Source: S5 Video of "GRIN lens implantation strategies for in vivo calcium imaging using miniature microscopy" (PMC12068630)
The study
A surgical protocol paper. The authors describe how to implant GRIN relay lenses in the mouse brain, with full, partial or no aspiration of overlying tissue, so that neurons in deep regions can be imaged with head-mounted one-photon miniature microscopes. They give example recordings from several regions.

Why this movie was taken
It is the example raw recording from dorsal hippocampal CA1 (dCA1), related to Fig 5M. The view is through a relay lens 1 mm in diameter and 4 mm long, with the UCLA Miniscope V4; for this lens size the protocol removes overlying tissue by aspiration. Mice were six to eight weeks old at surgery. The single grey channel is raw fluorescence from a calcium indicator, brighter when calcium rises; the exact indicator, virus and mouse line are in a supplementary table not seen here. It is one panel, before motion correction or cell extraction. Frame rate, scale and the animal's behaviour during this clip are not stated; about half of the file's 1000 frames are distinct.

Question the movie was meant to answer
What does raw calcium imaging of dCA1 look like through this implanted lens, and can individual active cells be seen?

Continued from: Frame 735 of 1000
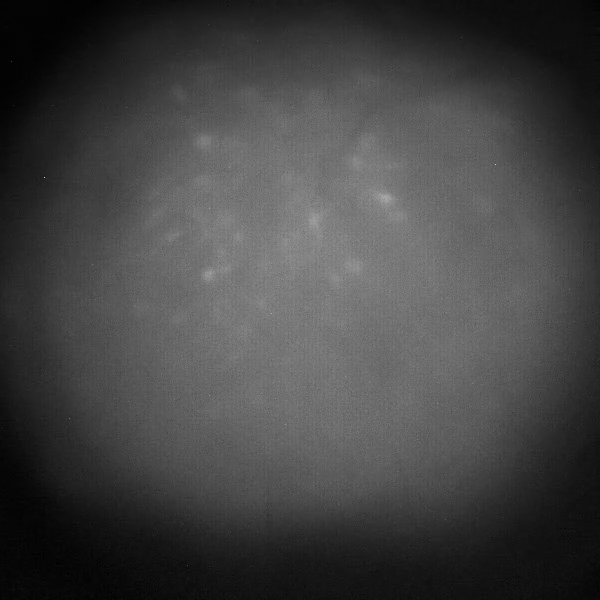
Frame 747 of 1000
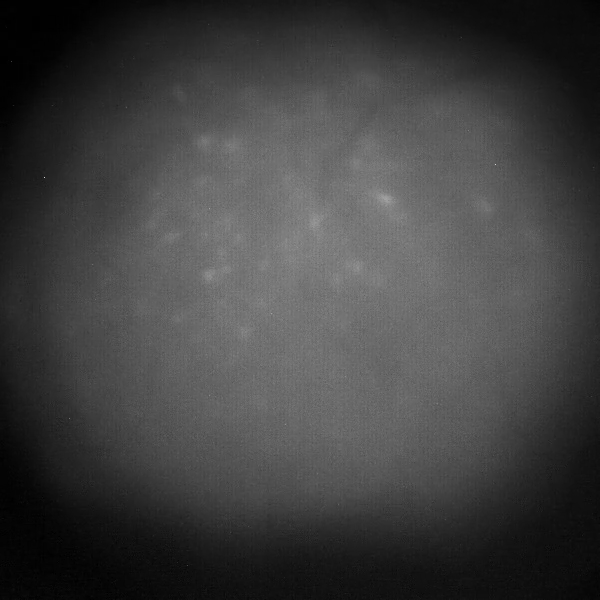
CA1 recruits a few well-separated cells within this short interval, while most of the active set holds. A soma some way below the trio, barely visible at first, brightens steadily and becomes distinct. It matches the place of the compact cell below the original cluster that was lit in the early, quieter stretch, so it is almost certainly the same neuron recruited again. Around mid-interval a compact cell switches on immediately right of the small upper-left cell, where a diffuse patch rose and faded earlier. It is probably also the same neuron firing again, which strengthens the earlier, tentative reading of a real soma. On the far side of the dark band, well away from the other active cells, a faint patch brightens gradually into a clear soma-like signal.

These sustained rises fit recent bursts with calcium entry outpacing clearance. Against them, the lower-right companion of the main cell beside the dark band loses about a third of its contrast while the main cell stays bright, again separating their signals. Slight defocus may soften the trio's lower member, but does not readily explain these opposite changes. The cells' wide spacing fits sparse recruitment, though a shared input remains possible.

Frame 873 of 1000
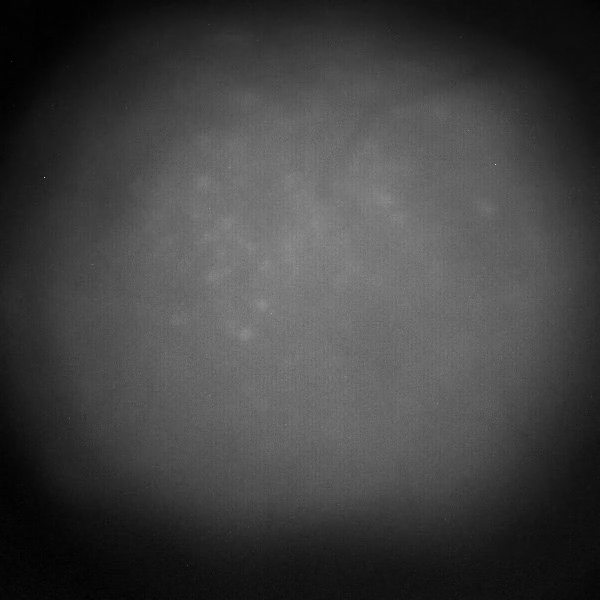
CA1 drifts into another wind-down, with one clear handover inside it. The cell on the far side of the dark band and the small upper-left cell peak early, then dim; the upper-left cell's right-hand neighbour also disappears. The soma just above the mid-field pair and the broad cell sink into the glow, and the main cell beside the dark band, bright for a long stretch, fades smoothly to a weak patch. Such graded losses fit calcium clearance as firing slows.

Against this decline, a soma below and to the right of the trio switches on, becomes the strongest signal around and just after mid-interval, then dims. It is the small cell that lit and faded earlier between the trio and the mid-field pair, so this is a return rather than a new cell. The cell just below and to its left, already bright early on, dips, strengthens again late and outlasts it. Their offset peaks suggest separately firing neighbours and argue against defocus alone, although the shared softening may include some. Late on, a cell to the trio's right rises and partly fades at the place of the bright central cell of the first frame, so that neuron too has probably fired again.

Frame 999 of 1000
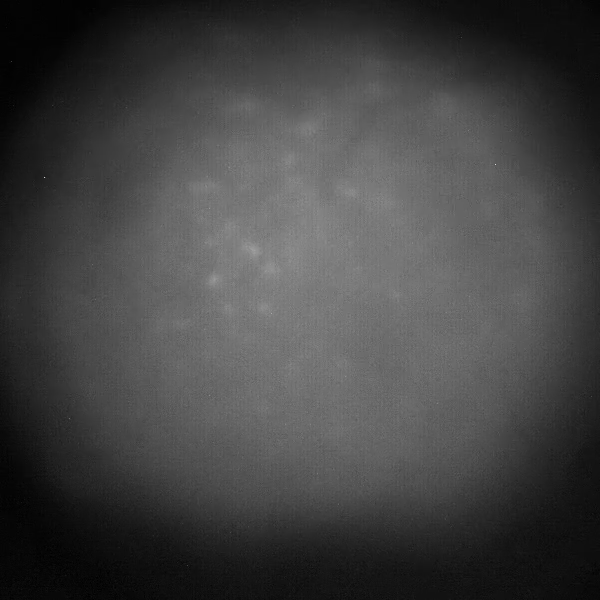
CA1 leaves the wind-down through successive local handovers, and the clip ends in a moderately active phase. First the soma below and to the right of the trio, which had been dimming, flares strongly again, probably from another burst. A small cell beside the one just below it lights at about the same time, and both of these then fade. A neighbour to the flaring soma's left brightens next and the two stay lit together before dimming, while an isolated cell far to the right comes and goes. Late on, activity returns to the original cluster: its bright central cell, a neighbour to the lower right of that cell and the trio's lower member light up close together and persist. All three sites were already lit in the first frame, so the same neurons have almost certainly been recruited again, presumably as their inputs recurred.

The main cell beside the dark band is lost early; a different soma nearby later peaks and softens. Soft signals toward the upper edge also strengthen. Better focus may help reveal those, but cannot readily explain the opposite changes below.

Overall, individual active cells are visible in this raw recording, though the diffuse glow and neighbouring sources limit how cleanly their signals can be separated.

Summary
Dorsal CA1 pyramidal neurons fire in bursts when their CA3 and entorhinal inputs are strong enough. Calcium enters the soma, the indicator brightens, and the signal fades more slowly as calcium is cleared. Here a changing set of cells, presumably mostly pyramidal, did this against a diffuse glow of neuropil and out-of-focus cells.

About half a dozen cells stood out at frame 1. Through frames 57–395 they gave way to others, a few at a time, until almost none was distinct. Then, from about frame 415, more than twenty cells came on within some 40 frames, and the glow over them rose. This active phase had two crests, near frames 525 and 605, and the overlap was greater than independently timed cells would give. It ran down by stages, with smaller recruitments through frames 695–770, was low by 873 and partly recovered by 999. Even at the crests only a quarter or so of the cells that changed during the clip were near their own maximum, so this was broad coordinated recruitment, not a burst of the whole population. Very short steps (57–59, 619–621, 729–735) showed persistence, fitting signals that outlast spikes; the jumps in glow there spanned the field and were probably illumination or camera level. Neighbours changing in opposite directions indicate separate calcium signals.

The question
The movie answers this clearly for the brightest cells and only partly for the rest. Raw dCA1 imaging through this lens looks like a broad glow with compact, soma-like spots. Frame 395 shows how little stands out when few cells are active, while frames 505 and 605 show many resolved spots. Activity is best shown by turnover and return: the original central cell faded by frame 57 and relit at the same place near frames 235, 851 and 979, and adjacent somata took opposite courses around frames 549–585. Soft signals, close neighbours and residual motion leave weaker cells uncertain. Raw frames alone cannot give reliable cell counts, spike times or cell types.

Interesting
1. Three cells of the first frame's cluster (central, lower left and lower right) were lit together again at the end, at matching positions. That the same neurons returned is nearly certain; why is not. A return of the focal plane is a weaker explanation, because the dark band had less contrast at the end than at the start. Place or context could recur instead. Test: motion-correct, match cells and compare with tracked behaviour and repeated laps.

2. The main cell beside the dark band stayed above half its peak from about frame 585 to 785, with small crests near 615, 660 and 700 and then a smooth decline. The crests favour repeated firing over slow clearance alone during the bright stretch. It could be a pyramidal cell or an interneuron. Test: cell-type-specific labelling with simultaneous electrophysiology.

3. The broad recruitment from about frame 415 could reflect a change in locomotion, arousal or shared input. The dark band kept its contrast as most cells came on, so focus is unlikely to be the main cause. Most active cells, roughly four in five, also lay in one half of the field, which could reflect tissue health, indicator expression, lens tilt or CA1 curvature. Test: synchronised behaviour video for the first; focal sweeps and histology for the second.

